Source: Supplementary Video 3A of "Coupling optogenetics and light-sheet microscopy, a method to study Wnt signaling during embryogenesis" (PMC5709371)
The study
The authors fuse Drosophila β-catenin (Armadillo, Arm) to the blue-light-sensitive plant domain CRY2 and to mCherry, as an optogenetic switch meant to control Wnt signaling, and film living embryos by light-sheet microscopy.

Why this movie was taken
It tests spatial control within one embryo. The embryo is an arm XM19 mutant, whose own Arm lacks the C terminus needed for Wnt-dependent transcription but retains adhesion, and it overexpresses Arm-CRY2-mCh. Red is mCherry, showing where the fusion protein is; it is imaged over the whole embryo with 561 nm light. Only the right half receives 488 nm blue light. Single panel, long axis vertical; the labels "No Light" (left) and "Light" (right) mark the two sides. Frames are probably maximum projections of light-sheet stacks (1 µm steps), about 2.5 min apart; the printed clock (hours:minutes) runs from 00:00 to 20:47. No scale bar is visible in the frames supplied.

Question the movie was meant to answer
How do the distribution of the fusion protein and the development of the embryo compare between the two sides over time?

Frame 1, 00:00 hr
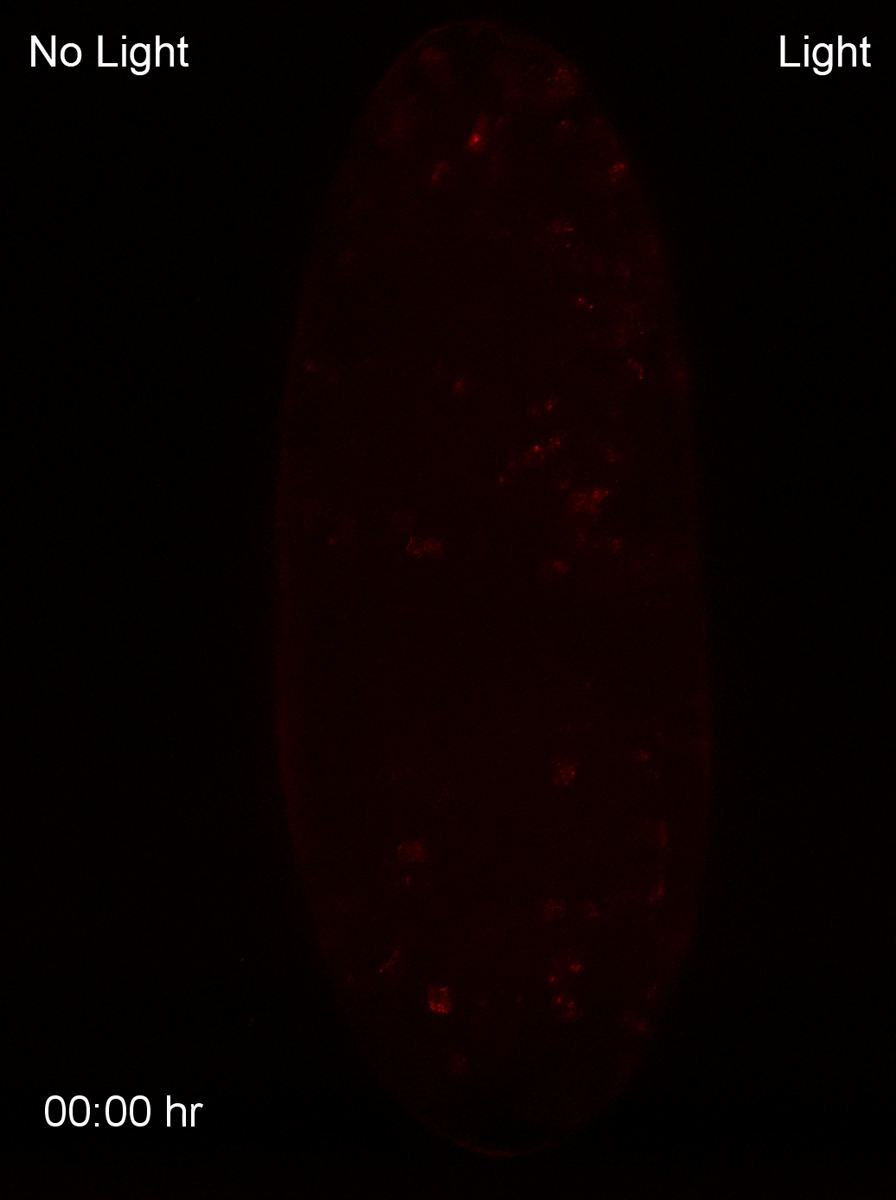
Armadillo (Arm) does two jobs in the fly embryo. At adherens junctions it links E-cadherin to α-catenin and the actin cortex. In the cytoplasm a destruction complex degrades it unless Wingless (fly Wnt) signals, and the Arm that survives then enters nuclei and activates targets with TCF, helping to pattern epidermal segments. The embryo's own XM19 Arm can support adhesion but not this transcription, so full Wnt output should depend on Arm-CRY2-mCh. In other work, blue light drives CRY2 into oligomers within seconds to minutes, while 561 nm light barely excites it. The test is whether lighting one half clusters the fusion and alters its function only there, with the dark half as control.

At the start, the embryo contains little fusion protein: mCherry is a faint diffuse haze without resolved cell outlines, so neither junctional Arm nor the developmental stage can be read. Part of the haze may be yolk autofluorescence. Scattered brighter patches, some granular, lie on both sides but are more numerous on the lit side. They could be early clusters, a few strongly expressing cells or autofluorescent material. Because this asymmetry is present in the first frame, and prior blue exposure is unknown, it cannot yet be credited to light.

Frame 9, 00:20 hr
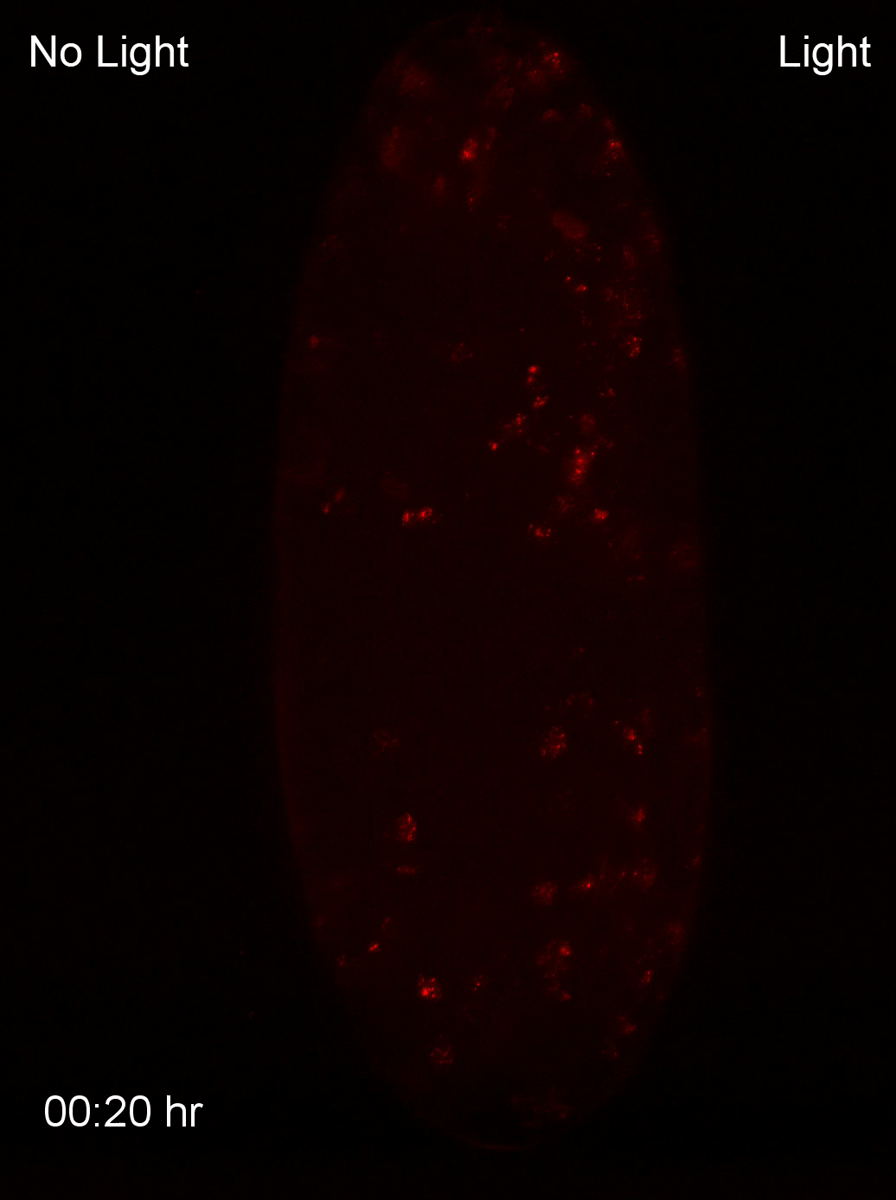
The fusion protein is probably accumulating in a scattered subset of cells, on both sides of the embryo. Most existing patches brighten gradually over the 20 minutes, and additional puncta appear, especially on the lit side. Rising synthesis and mCherry maturation could produce this slow gain, as could progressive concentration of Arm-CRY2-mCh into clusters. The patches persist and brighten, which makes inert autofluorescence less likely for most of them.

The patches also ride on a moving tissue. Those along the trunk shift toward the upper pole on both sides, while several near that pole move slightly the other way, so this is not whole-embryo drift. Morphogenesis is therefore under way in both halves, though its stage remains unreadable.

Several patches resolve into groups of puncta, including some on the dark side. Clustering is thus not exclusive to the lit half; basal CRY2 assembly, scattered blue light or vesicular Arm could explain it. The lit side's excess still partly reflects its head start.

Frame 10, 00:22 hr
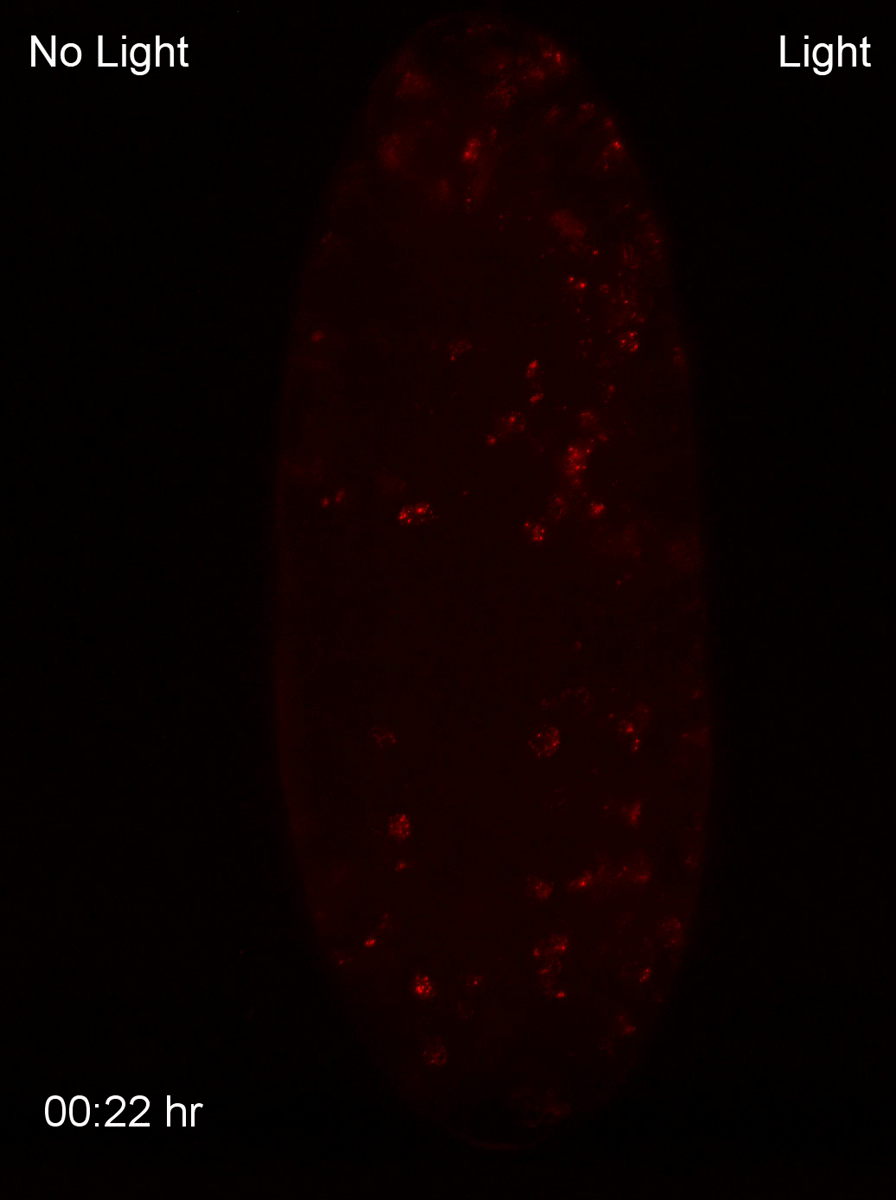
Arm-CRY2-mCh stays in the same scattered patches over these two minutes. Inside them the puncta rearrange, with no clear new accumulation on either side. On the lit side, one mid-trunk patch now reads as a rounded, partly ring-shaped set of puncta around a dimmer centre. A dark-side pair farther toward the upper pole looks more like one continuous cluster. If the embryo is of typical length, these patches are roughly one to a few cells across, so the puncta probably sit in the cytoplasm or at the cortex around a nucleus. Without a membrane or nuclear marker, that remains a guess.

Puncta that move while their patch holds together fit mobile assemblies or vesicles within living cells, though cell movement through the imaging planes could also change the pattern. In other work CRY2 clusters within minutes of blue light, yet no burst appears on the lit side here. Clustering there may already have been established, or these puncta may not depend on light.

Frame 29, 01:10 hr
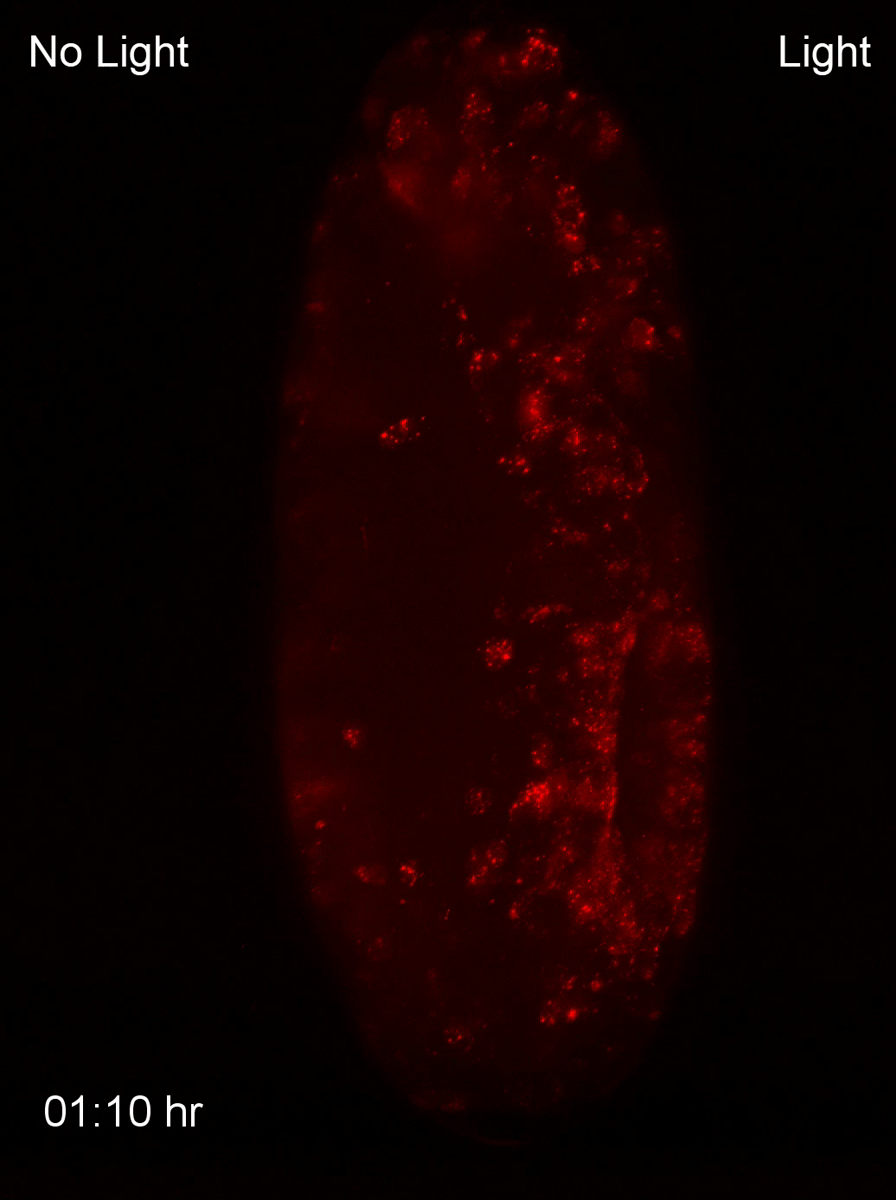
The two halves are now diverging. Lit tissue fills with Arm-CRY2-mCh puncta, mostly after about 00:45, while dark-side puncta stay confined to a few patches and the dark flank and head gain mainly diffuse haze. This is the first pattern here that fits light-driven clustering. CRY2 oligomerises within minutes elsewhere, so this slower build-up probably tracks rising fusion protein, with blue light assembling it as it is made. Anatomy is a serious alternative: the broad dim centre may be yolk-rich or weakly expressing tissue, and the dark flank may lie out of focus.

Tissue in both halves keeps moving toward the upper pole. Persistent patches on each side shift by similar distances, so clustering has not visibly stalled morphogenesis. On the lit flank, a sharp, punctate tissue edge emerges from about 00:37 beside a dim cleft, which could be a furrow or the border of an epithelial sheet. Arm enriched at junctions could mark it, but cell outlines remain unresolved.

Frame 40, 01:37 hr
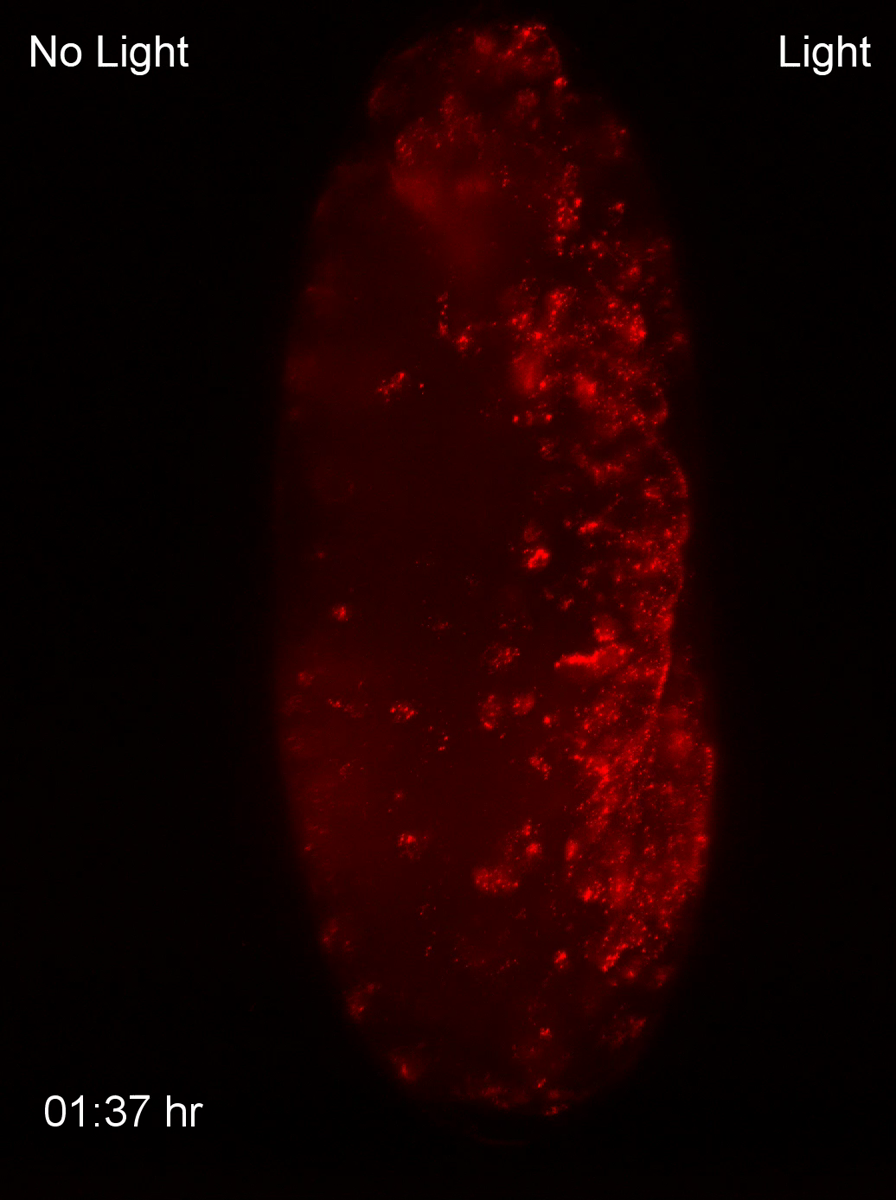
The embryo is probably in germ-band retraction, when the folded trunk shortens and its tail swings back around the posterior pole. Two opposed movements support this. Patches of Arm-CRY2-mCh on the main trunk surface travel toward the upper pole, fastest in the lower trunk and slowest near the upper end, so the tissue between them shortens. Meanwhile the outer lobe on the lit flank withdraws toward the lower pole, and the dim cleft narrows. The upper pole would then be the head and the lit flank roughly dorsal. The sharp punctate edge now looks more like the margin of a moving epithelial sheet than a static furrow.

Dark-side patches travel as readily as lit ones, so clustering has not locally blocked this movement. Puncta become denser on the lit flank, but a few more also appear in the lower dark half, partly carried in from the pole. If the lit flank is dorsal, the halves differ in tissue as well as light, which weakens the dark side as a control.

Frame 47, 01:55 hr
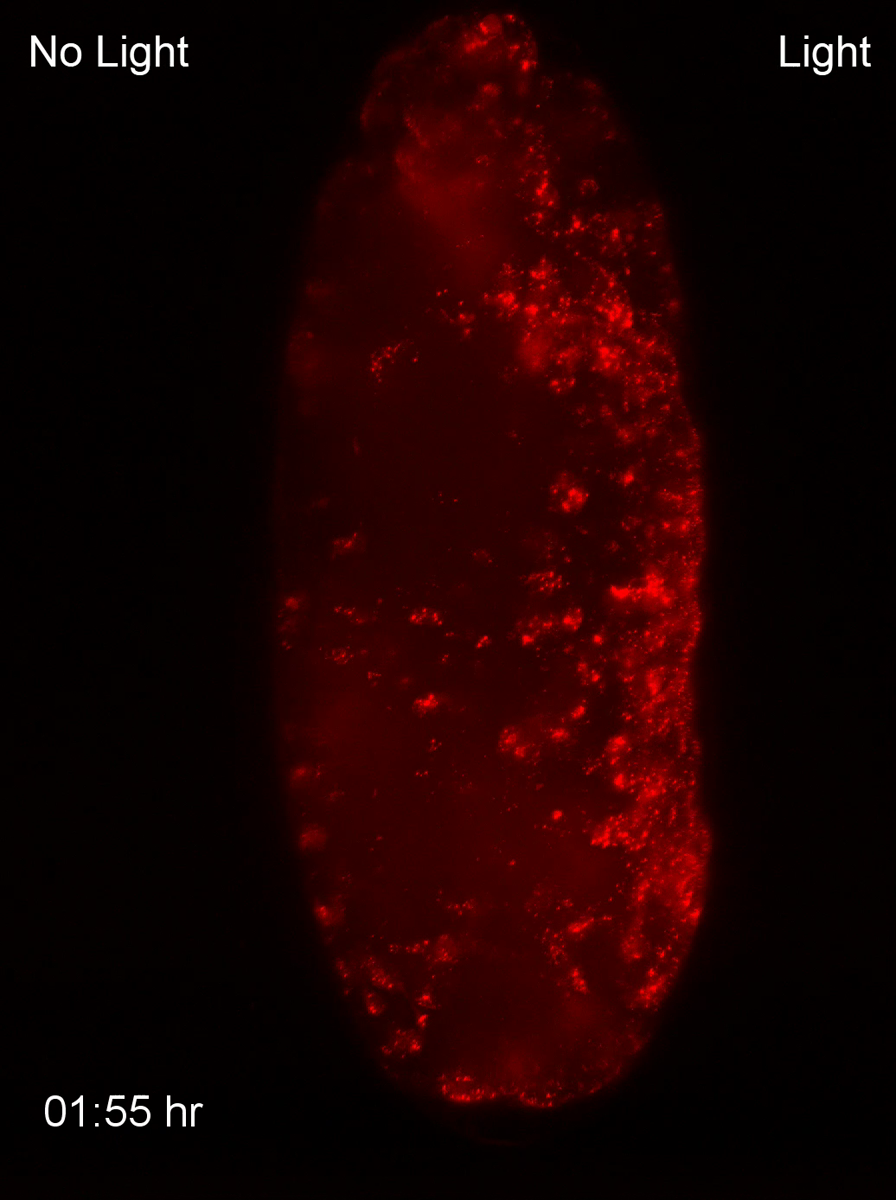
Germ-band retraction is advancing: the outer lobe's edge on the probable dorsal flank withdraws further toward the posterior pole, and the cleft closes as the trunk's punctate margin becomes flush with the flank. Tracked patches still travel headward, several times farther in the lower trunk than near the head. Lit patches also shift toward the dorsal flank, while most dark ones travel nearly straight. The epidermis thus seems to shorten along the body while spreading dorsoventrally, probably through cell-shape change and rearrangement, although slight body roll could contribute.

From about 01:45, groups of Arm-CRY2-mCh puncta appear on the dark side near the posterior pole, probably carried around it by the retracting tail. Tissue can therefore move through a fixed light boundary, and some of these cells may have been lit earlier. In the same study's on-off movie, clusters of this fusion take about a quarter of an hour to halve after blue light stops and about 25 minutes to return to baseline. Newly arrived groups could therefore still be light-made, whereas the dark-side patches present since the start have outlasted that decay and need scattered light or light-independent assembly. Movement remains robust in both halves.

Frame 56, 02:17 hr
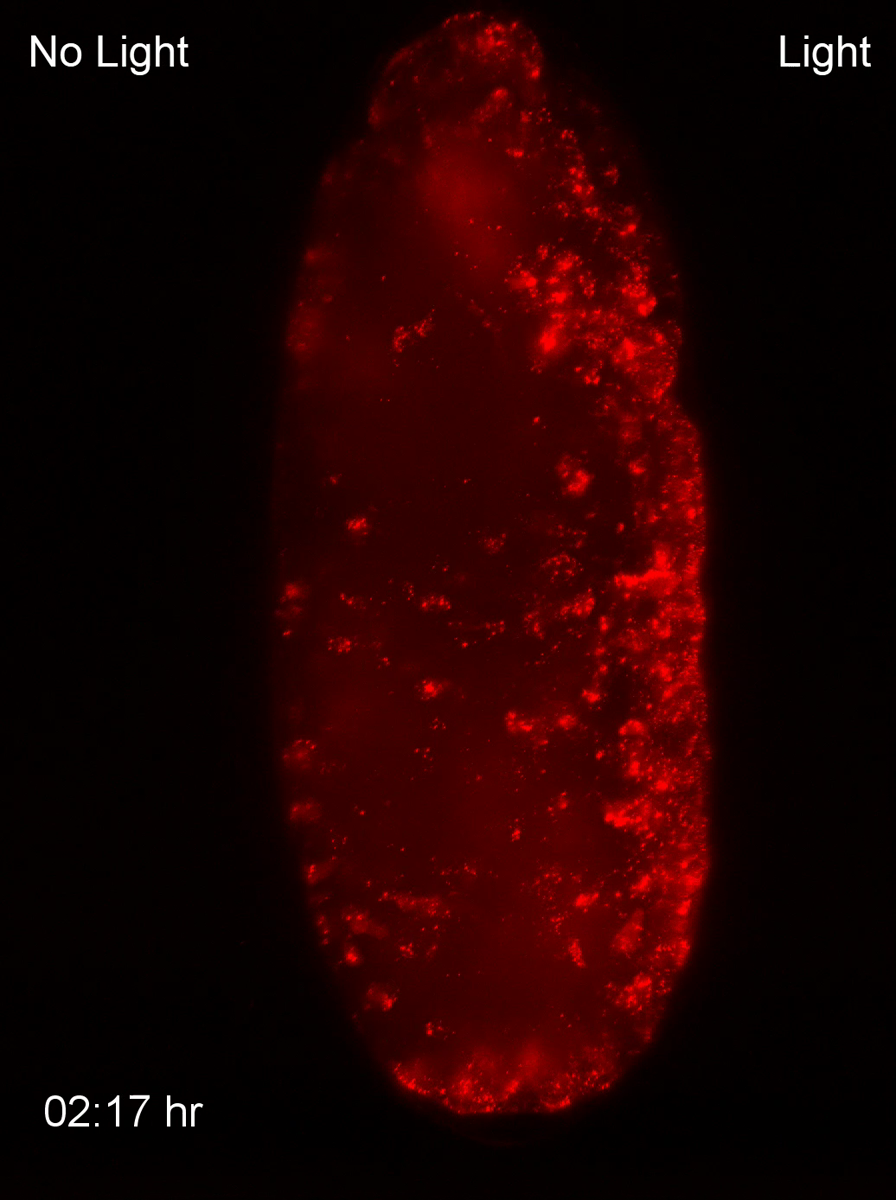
The embryo appears to be finishing germ-band retraction. The step left by the retracting lobe on the probable dorsal flank has smoothed out, the posterior pole has become rounder and is now lined with Arm-CRY2-mCh puncta, and the pole-derived groups on the dark side have moved headward along that flank. Trunk patches in both halves still drift headward, fastest near the posterior, so lit cells continue to move with their neighbours.

Head-side tissue on the lit flank also shifts dorsally, and from about 02:05 a notch separates it from the trunk, then deepens. This probably marks a fold or segment boundary near the head–trunk junction, where epithelial cells bend inward. A defect caused by clustered Arm is possible, but the dark half shows no equivalent dorsal margin for comparison.

A compact patch beside the notch brightens steadily, consistent with local fusion-protein accumulation or its rise into better focus. Old dark-side patches persist, and the lit–dark contrast changes little.

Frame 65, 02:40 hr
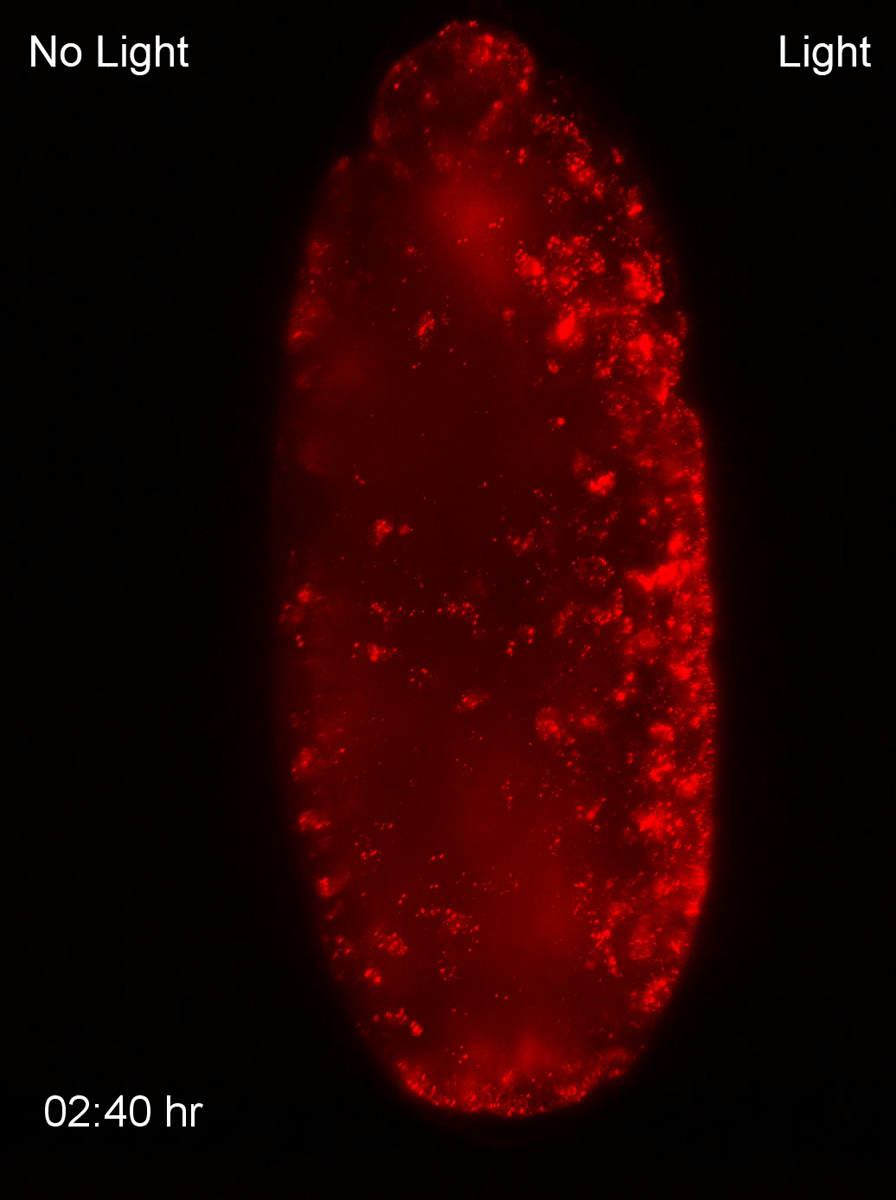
The trunk tissue has stopped moving headward and now travels mainly around the body toward the probable dorsal flank, which fits the end of germ-band retraction. Patches of Arm-CRY2-mCh near mid-face shift furthest in this direction, those on either flank less, and many posterior ones slip slightly tailward. Epidermis spreading dorsally could do this, as before dorsal closure. Yet the mid-face maximum is also what a body roll would give, so closure cannot be claimed without seeing its leading edge.

The head lobe becomes more sharply set off, with a cleft deepening on its dark side as well. This bilateral reshaping suggests normal head morphogenesis and weakens the idea that clustered Arm caused the notch on the lit flank, which persists.

One dark-side patch nearing the midline dims and loosens instead of gaining puncta. It may be leaving focus or dispersing, so it gives no sign of light-induced clustering. The overall lit–dark contrast is largely unchanged.

